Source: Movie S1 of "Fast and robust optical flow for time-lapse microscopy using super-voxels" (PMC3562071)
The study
The authors develop a computational method that estimates motion between consecutive 3D volumes by grouping foreground voxels into small regions (super-voxels), and test it on light-sheet recordings of Drosophila and zebrafish embryos.

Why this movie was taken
It shows the method applied to a Drosophila embryo during mitotic cycle 13. Cell nuclei carry a fluorescent reporter (not named), imaged by SiMView light-sheet microscopy; no mutant or treatment is mentioned. Left panel: maximum intensity projection of the raw data (grey). Right panel: estimated flow for each voxel contributing to that projection; black is background, and colour is read against the wheel at top left, apparently giving direction and, by saturation, size of motion (the available caption is cut off here, so this is unsure). There are 50 time points; the printed clock runs 00:00 to 20:25, read as min:s, so about 25 s per frame. Scale bar 20 µm.

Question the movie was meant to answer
How do the nuclei move over this period, and how does the estimated motion vary between groups of nuclei and over time?

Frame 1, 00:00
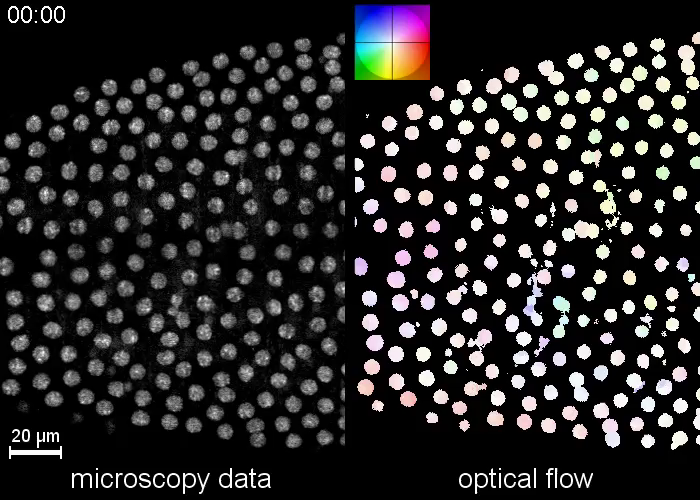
This is the syncytial blastoderm of a Drosophila embryo, in which the nuclei share one cytoplasm and sit in a single layer beneath the plasma membrane, with no complete cell membranes between them. From other work, each nucleus is held at the cortex by its centrosomes, astral microtubules and an overlying actin cap, and forces between neighbouring asters help space the layer. The nuclei divide almost synchronously; waves of Cdk1 activity commonly sweep the embryo, and spindle elongation and cytoplasmic flow then displace nuclei. The movie asks how these movements vary between regions and through the cycle.

For now the nuclei appear to be in interphase or perhaps very early prophase: they are round, about 6 µm across and roughly 9–11 µm from their neighbours, with no metaphase plates or separating daughter pairs. Their speckled interior suggests a chromatin-bound reporter, probably with denser heterochromatin or early condensation, though one frame cannot distinguish these. One mid-field group is abnormal: an undersized nucleus, a small chromatin fragment and a larger nucleus touch in a chain, perhaps sisters that failed to part cleanly in the previous mitosis.

Estimated motion is weak, if pale flow means slow movement. Neighbouring nuclei often share a direction while distant groups differ, consistent with gentle local drift of a mechanically coupled layer. Most irregular flow patches between central nuclei probably come from dim background or deeper signal, so I would not read them as nuclear movement.

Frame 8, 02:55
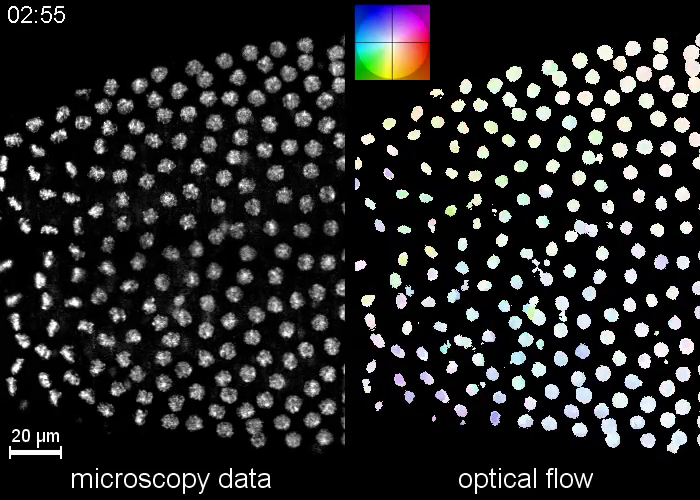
A mitotic wave is entering this stretch of the blastoderm from the embryo's tapering end. Chromatin nearest that pole grew brighter and coarser by about 02:05, became compact by 02:30, and now forms short, edge-on bars a few nuclear rows deep. These are metaphase or late prometaphase plates; seeing them edge-on fits spindles lying parallel to the surface. Beyond them, nuclei are condensing, and the farthest remain round and speckled, so this one frame spans successive mitotic stages. No sister chromatids have visibly separated.

The gradient fits Cdk1 activation spreading through shared cytoplasm. In other embryos of this age, Chk1 decline and Cdk1-driven feedback set the timing, but Cdk1 is not imaged here.

Nuclei largely keep their positions, and estimated flow stays weak, with regional directions changing between time points. There is therefore no sustained displacement yet. Some flow near the pole probably reflects chromatin compaction rather than whole-nucleus travel.

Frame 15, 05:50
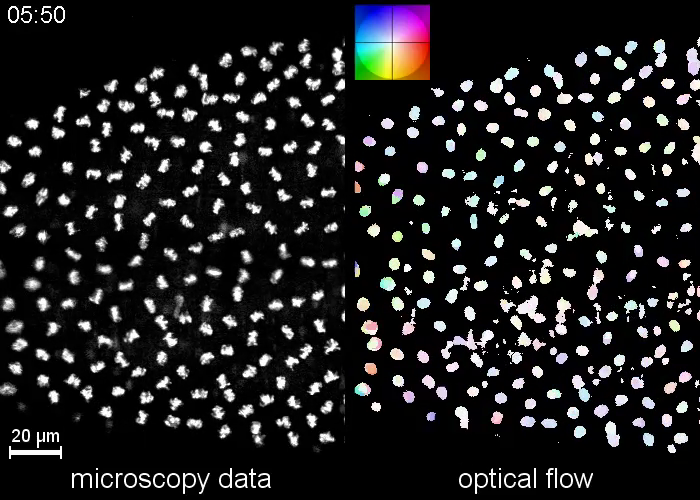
The mitotic wave has crossed this stretch of blastoderm, and the nuclei nearest the tapering end are now entering anaphase. Chromatin condensed row after row, at roughly 1.3 µm/s, until by about 04:35 almost every nucleus held a compact plate. Plate orientations vary, so spindles lie near the surface plane without a common axis.

The malformed mid-field group is the clear exception. Its chromatin was still dim and swollen at 04:10, when its neighbours held bright plates, and its larger member then condensed late into an irregular clump without a clean plate. A nucleus sharing this cytoplasm yet lagging its neighbours suggests a local fault, such as damaged, bridged or unreplicated DNA.

Near the pole, plates held for about 2.5 minutes before broadening and dimming at 05:50. Some contain opposing flow directions within a single chromatin mass, as expected if sister chromatids are starting to part, though clear gaps are not resolved. In other systems, APC/C-Cdc20 triggers this step by releasing separase to cleave cohesin.

Between about 03:20 and 04:10, opposite flanks of the late-condensing region drifted toward each other by about half a micrometre each, in the raw images as well as the flow, and one flank then moved back. This may reflect brief cortical or cytoplasmic movement, or uneven compaction. Stronger motion now clusters where the wave began.

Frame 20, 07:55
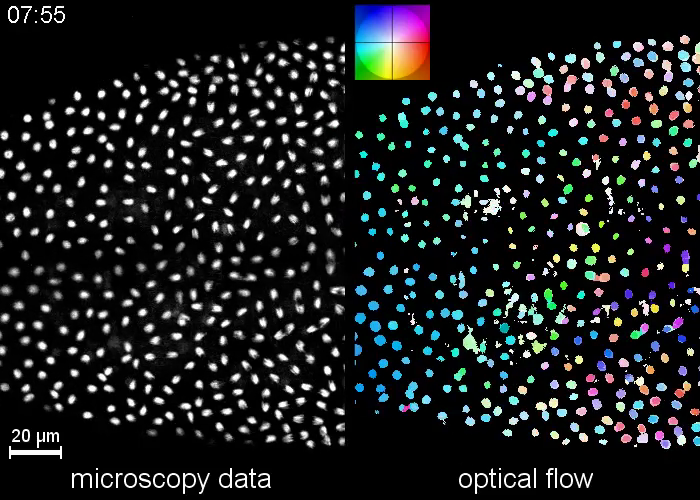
The blastoderm nuclei are dividing in a wave of anaphase that runs from the tapering end. Sister chromatids were clearly parting near the pole by 06:15 while farther nuclei still held plates. The front passed mid-field around 07:00 and reached the far side by about 07:30, at roughly 1.3 µm/s. The layer now holds about twice as many, smaller chromatin masses. Behind the front they are compact and probably in telophase; farther ones remain elongated and often paired.

The malformed mid-field group did not divide with its neighbours. Its larger member stayed one bright, forked clump from 07:05 to 07:55 while sisters parted all around it, with dimmer chromatin trailing beside it, so chromosome segregation probably failed there.

Motion changes in two phases. During separation, neighbouring daughters have strong opposing flow, as expected from anaphase spindles pulling and then pushing sisters apart. Behind the front, the layer moves coherently toward the pole, at about 4–5 µm/min nearest it, in the raw images as well as the flow. In other embryos, nuclei move toward the poles after anaphase onset and later move part of the way back [PMC8641897]; elongating spindles are one proposed motor. The present movement fits that outward leg, away from the front, though cortical contraction or cytoplasmic flow could contribute.

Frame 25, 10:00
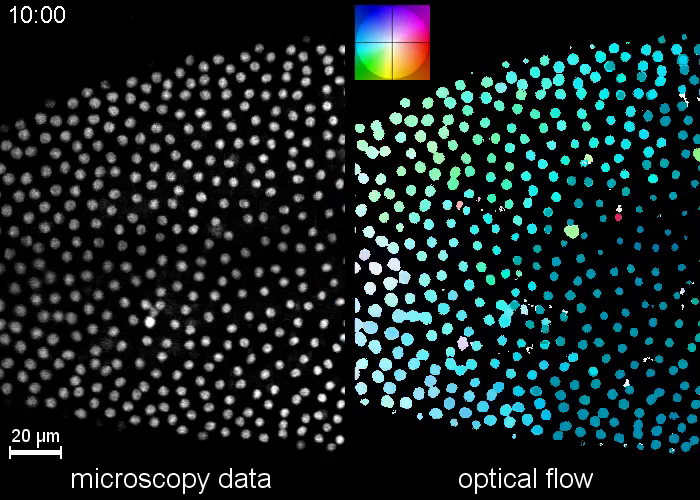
The daughter nuclei are leaving mitosis and re-forming, while the whole layer is carried toward the tapering pole, away from the front that has just passed. The last elongated anaphase chromatin, at the far edge, compacted by about 08:45. Chromatin then dimmed, rounded and swelled, starting near the pole, as expected if Cdk1 activity falls, chromosomes decondense and nuclear envelopes re-form. By 10:00 pole-side nuclei are larger and faintly speckled, while farther ones remain smaller and brighter. If this was mitosis 13, these are early cycle 14 nuclei. The clump that failed to divide has rounded into a compact, very bright body and is not dimming with its neighbours.

The opposing sister movements gave way to field-wide poleward flow by 08:45. Nuclei reached about 6–9 µm/min, with the fastest stretch moving away from the pole in the order of division, and shifted some 8–11 µm between 08:20 and 10:00. Pole-side nuclei had nearly stopped by 10:00 while farther ones still moved fast. Density, slightly lowest near the pole at 08:45, is now highest there, so nuclei really are transported. In other embryos the same poleward leg peaks near 8 µm/min about 3 minutes after anaphase onset [PMC8641897]. Elongating spindles probably drive it, with cortical pull and cytoplasmic flow as possible contributors.

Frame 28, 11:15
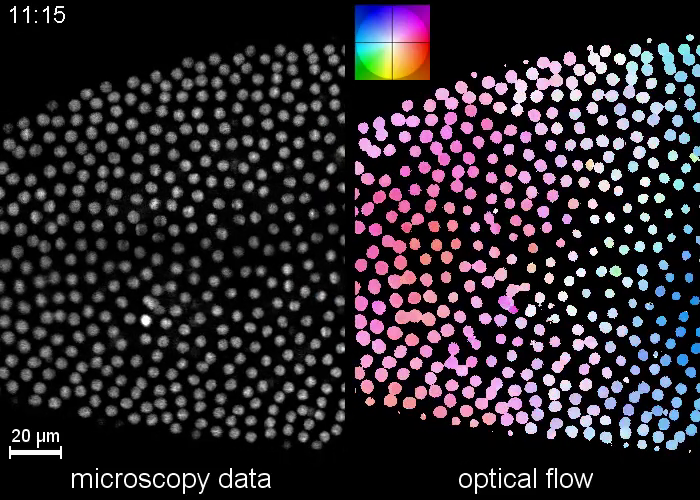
The nuclear layer is now reversing direction, starting at the tapering pole, as early interphase nuclei continue to re-form. Pole-side nuclei were nearly stationary by 10:25, drifted weakly away from the pole at 10:50 and do so more strongly at 11:15. Nuclei at the far side still move poleward, but more slowly, so the two groups converge on the mid-field. The near-stationary zone between them crossed the field at roughly 1.4 µm/s, similar to the anaphase front, so each row reverses about 4 minutes after its own chromatids parted.

The poleward leg therefore ends row by row rather than all at once. In other embryos, elongating spindles are thought to drive the outward leg, while recovering cortical actin supports the return; neither is imaged here.

Meanwhile the farther nuclei have swollen, dimmed and become speckled, narrowing their lag behind pole-side nuclei, as expected for spreading decondensation and nuclear import.

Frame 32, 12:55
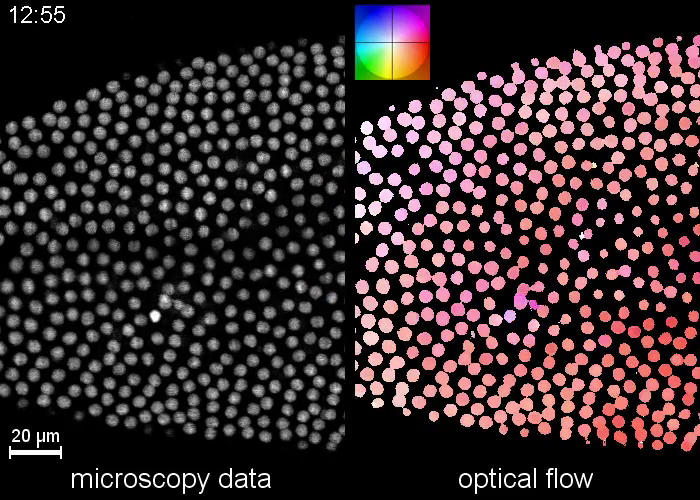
The nuclear layer has completed its reversal, and essentially every row of probable early cycle 14 nuclei now moves away from the tapering pole. Far-side nuclei had nearly stalled by 11:40 and joined the return by 12:05, so the turning front left the field at about its earlier speed. The return peaked at about 3 µm/min, near 11:30 at the pole side and after 12:00 on the far side, so it is less than half as fast as the outward leg. At 12:55 pole-side nuclei have slowed to about half their peak while far-side nuclei keep moving. Start and slowdown thus both follow the order of division, which supports a timed response in each row and argues against simple drift of the whole embryo. Nuclei have come back 3–5 µm since 10:50, and the raw images show this too.

The slowing fits a stretched, viscous cortex relaxing toward rest, probably as interphase actin recovers, though cytoplasmic flow could contribute.

Nuclei are also larger and more uniformly speckled, consistent with continued import and decondensation. The compact, very bright body mid-field, formed from the clump that failed to divide, still has not decondensed, as expected for a damaged nucleus.

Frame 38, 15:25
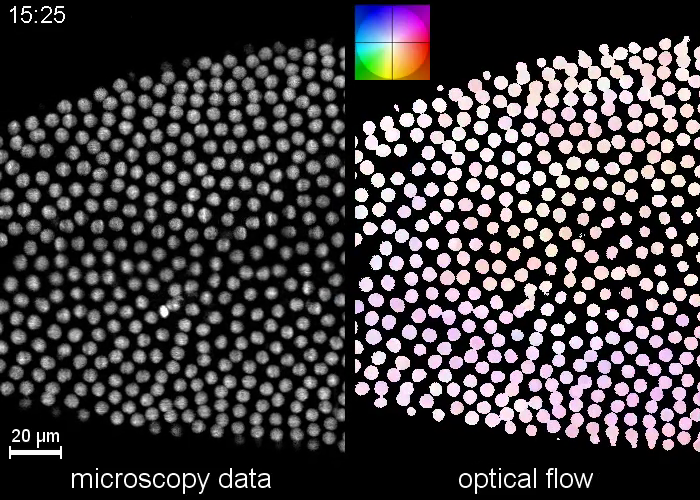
The nuclear layer is settling into early interphase as its return movement dies away. Far-side nuclei, the last to divide, still moved at about 2.7 µm/min at 13:20. They slowed to about half that by 13:45 and to below 1 µm/min by 14:35, lagging the pole side throughout, so the slowdown crossed the field in the order of division. Since 12:55 nuclei have shifted about 1.5 µm near the pole and about 3 µm on the far side. A smooth decay without rebound fits an overdamped cortex relaxing after spindle forces end, although actin and cytoplasmic flow are not imaged.

Since about 14:35 one flank has also drifted slowly toward the midline, by about 0.2 µm per 25 s, while the other has hardly moved sideways. Simple whole-embryo drift would not give this difference, though a slight roll or estimation error could; local evening-out of spacing is only a guess.

Nuclei have swollen slightly and remain speckled, as expected with continued import. The very bright body stays condensed and has moved with its neighbours, so it appears to be carried passively. It has become oval and touches one neighbour. Damaged nuclei often drop below the layer in other embryos [PMC3566930]; a projection would hide a small inward shift here.

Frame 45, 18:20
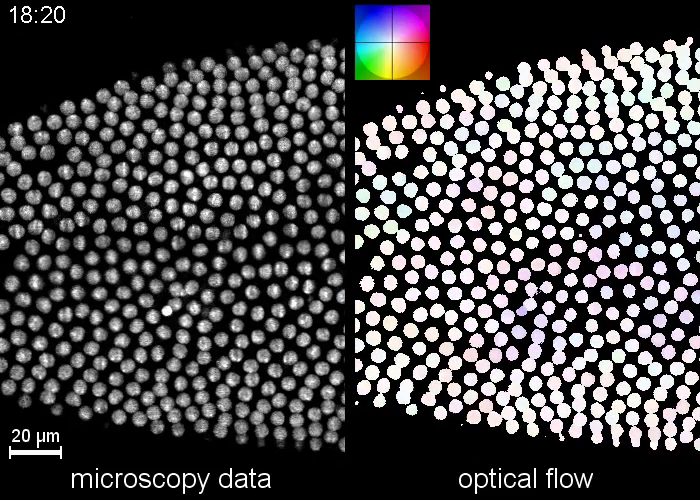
The blastoderm nuclei have come almost to rest in interphase, with the return movement essentially spent. Over these three minutes most nuclei shifted less than about 1 µm, still away from the pole. The whole return amounts to about 7–8 µm, against some 14–16 µm of earlier poleward travel, so the layer settles roughly halfway back. Nuclei in other embryos also recover their positions only partly [PMC8641897], which argues against a purely elastic recoil.

The flanks approached the midline by about half a micrometre each, one mainly before 16:40 and the other mainly afterwards. This lends weak support to late evening-out of the spacing. The midline looks somewhat sparser, but the curved flanks are foreshortened in this projection, so that contrast may not be real. After 17:30 weak flow appears in patches, some pointing poleward, but its direction changes between time points, so I would not call it a second reversal.

Nuclei are slightly larger and brighter, with distinct bright foci. Continued reporter import and heterochromatin clustering could explain this, as could a change in display scaling. No row shows condensation, so nothing suggests renewed mitotic entry.

The very bright body shrank to a lozenge around 16:15–17:05, then rounded up. It remains condensed and partly overlaps one neighbour, consistent with a damaged nucleus that has not re-formed.

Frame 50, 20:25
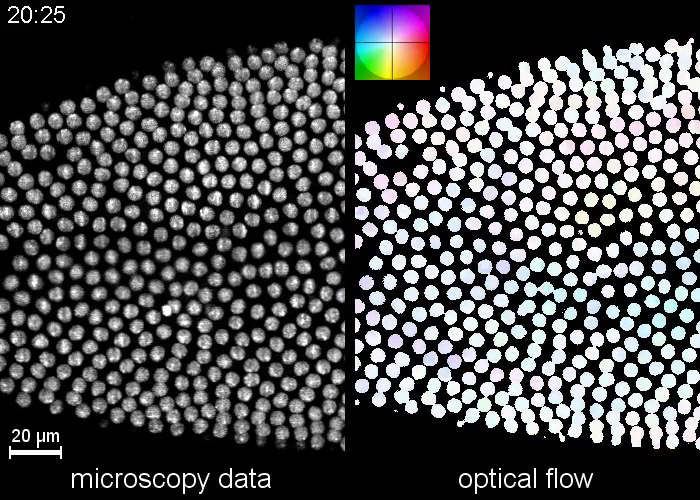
The nuclear layer is at rest in interphase, and little has changed since 18:20. Most nuclei, including the condensed bright body, moved by about half a micrometre or less. Weak flow still appears in patches: a far-side flank group drifts away from the pole at 19:35, then flow there turns roughly poleward by 20:00–20:25. These brief reversals add little net displacement, so they may reflect small cortical or cytoplasmic fluctuations, or estimation noise, rather than an organised wave.

Nuclei stay round, speckled and similar in size, with no row condensing. Recovered actin and asters probably hold them in place, though neither is imaged, and the nuclei do not drift back toward their positions before division. The bright body remains condensed and overlaps its neighbour.

This quiet period fits the long interphase 14 known from other embryos, but about ten minutes would also fit interphase 13. Density helps: there are about 18 nuclei per 1000 µm², double the count before division. Wild-type embryos hold about 26 after their last synchronous division [PMC5374399], and the pole regions are 22–42% sparser than the middle [PMC8641897], so cycle 14 fits better, if the printed scale is right. Overall, strong motion followed anaphase and its relaxation, row by row.

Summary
Blastoderm nuclei share cytoplasm and a mechanically coupled cortex, so a mitotic wave becomes a wave of movement. Speckled interphase nuclei barely drifted at 00:00. Condensation then spread from the tapering end, forming plates there by 02:55 and almost everywhere by about 04:35. Sister chromatids separated near the pole by 06:15, and the anaphase front reached the far side by 07:30 at about 1.3 µm/s, roughly doubling the nuclei. Daughter nuclei then moved poleward, away from the front, field-wide by 08:45 and at up to 6–9 µm/min, before their chromatin decondensed. Pole-side nuclei reversed by 10:50 and far-side nuclei by 12:05. The return peaked at about 3 µm/min, faded from the pole outward, and was nearly spent by 15:25. Round, larger interphase nuclei were almost still at 20:25.

Other work links such waves to Cdk1 activity, outward displacement to elongating spindles or to attraction between nuclei [PMC8641897], and return to a recovering actin cortex. None of these was imaged, so they remain likely explanations here.

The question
The movie answers this clearly in pattern and amount, and only partly in cause. Nuclei move little before anaphase (00:00, most of 05:50). Neighbouring daughters then move oppositely (06:15–07:55), whole groups move poleward by some 14–16 µm (to about 10:00–11:15), and the layer returns row by row by 7–8 µm, about half the way. At 11:15 pole-side nuclei already move away from the pole while far-side nuclei still move toward it, with a nearly still zone between. At 15:25 motion is weak, with a slight difference between flanks, and by 20:25 only small patches remain. The raw images support the large displacements. The printed wheel carries no speed values, and weak flow may be noise or changing chromatin shape.

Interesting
First, each row reverses about 4 minutes after its anaphase, at both ends of the field, yet comes only halfway back. This could mean a local clock set by mitotic exit, such as actin recovery, acting on a cortex that yields as well as stretches; passive relaxation of a coupled layer could give similar timing. I am confident of the order, the delay and the incomplete return, less of the mechanism. Imaging spindles, actin and Cdk1 activity together, then delaying mitosis locally, would test it.

Second, one nucleus fails to divide. It begins at 00:00 in a touching chain of misshapen chromatin bodies, condenses later than its neighbours (04:10), stays a single clump while they separate (07:05–07:55), and becomes a bright body that remains condensed to 20:25. An incomplete previous division, leaving bridged or damaged DNA, is probable. The sequence is clear; its cause is uncertain. Earlier lineage tracking and DNA-damage and centrosome markers would test this, as would loss of Chk2, which strongly reduces fallout of damaged nuclei in mof mutants [PMC3566930].

Third, late-condensing flanks converged by about half a micrometre around 03:20–04:10, before anaphase. This could reflect cortical contraction or cytoplasmic flow, but uneven compaction could mimic it. Confidence in the cause is low. Tracking nuclear centroids with myosin and cytoplasmic tracers, then inhibiting Rho kinase, would separate these.

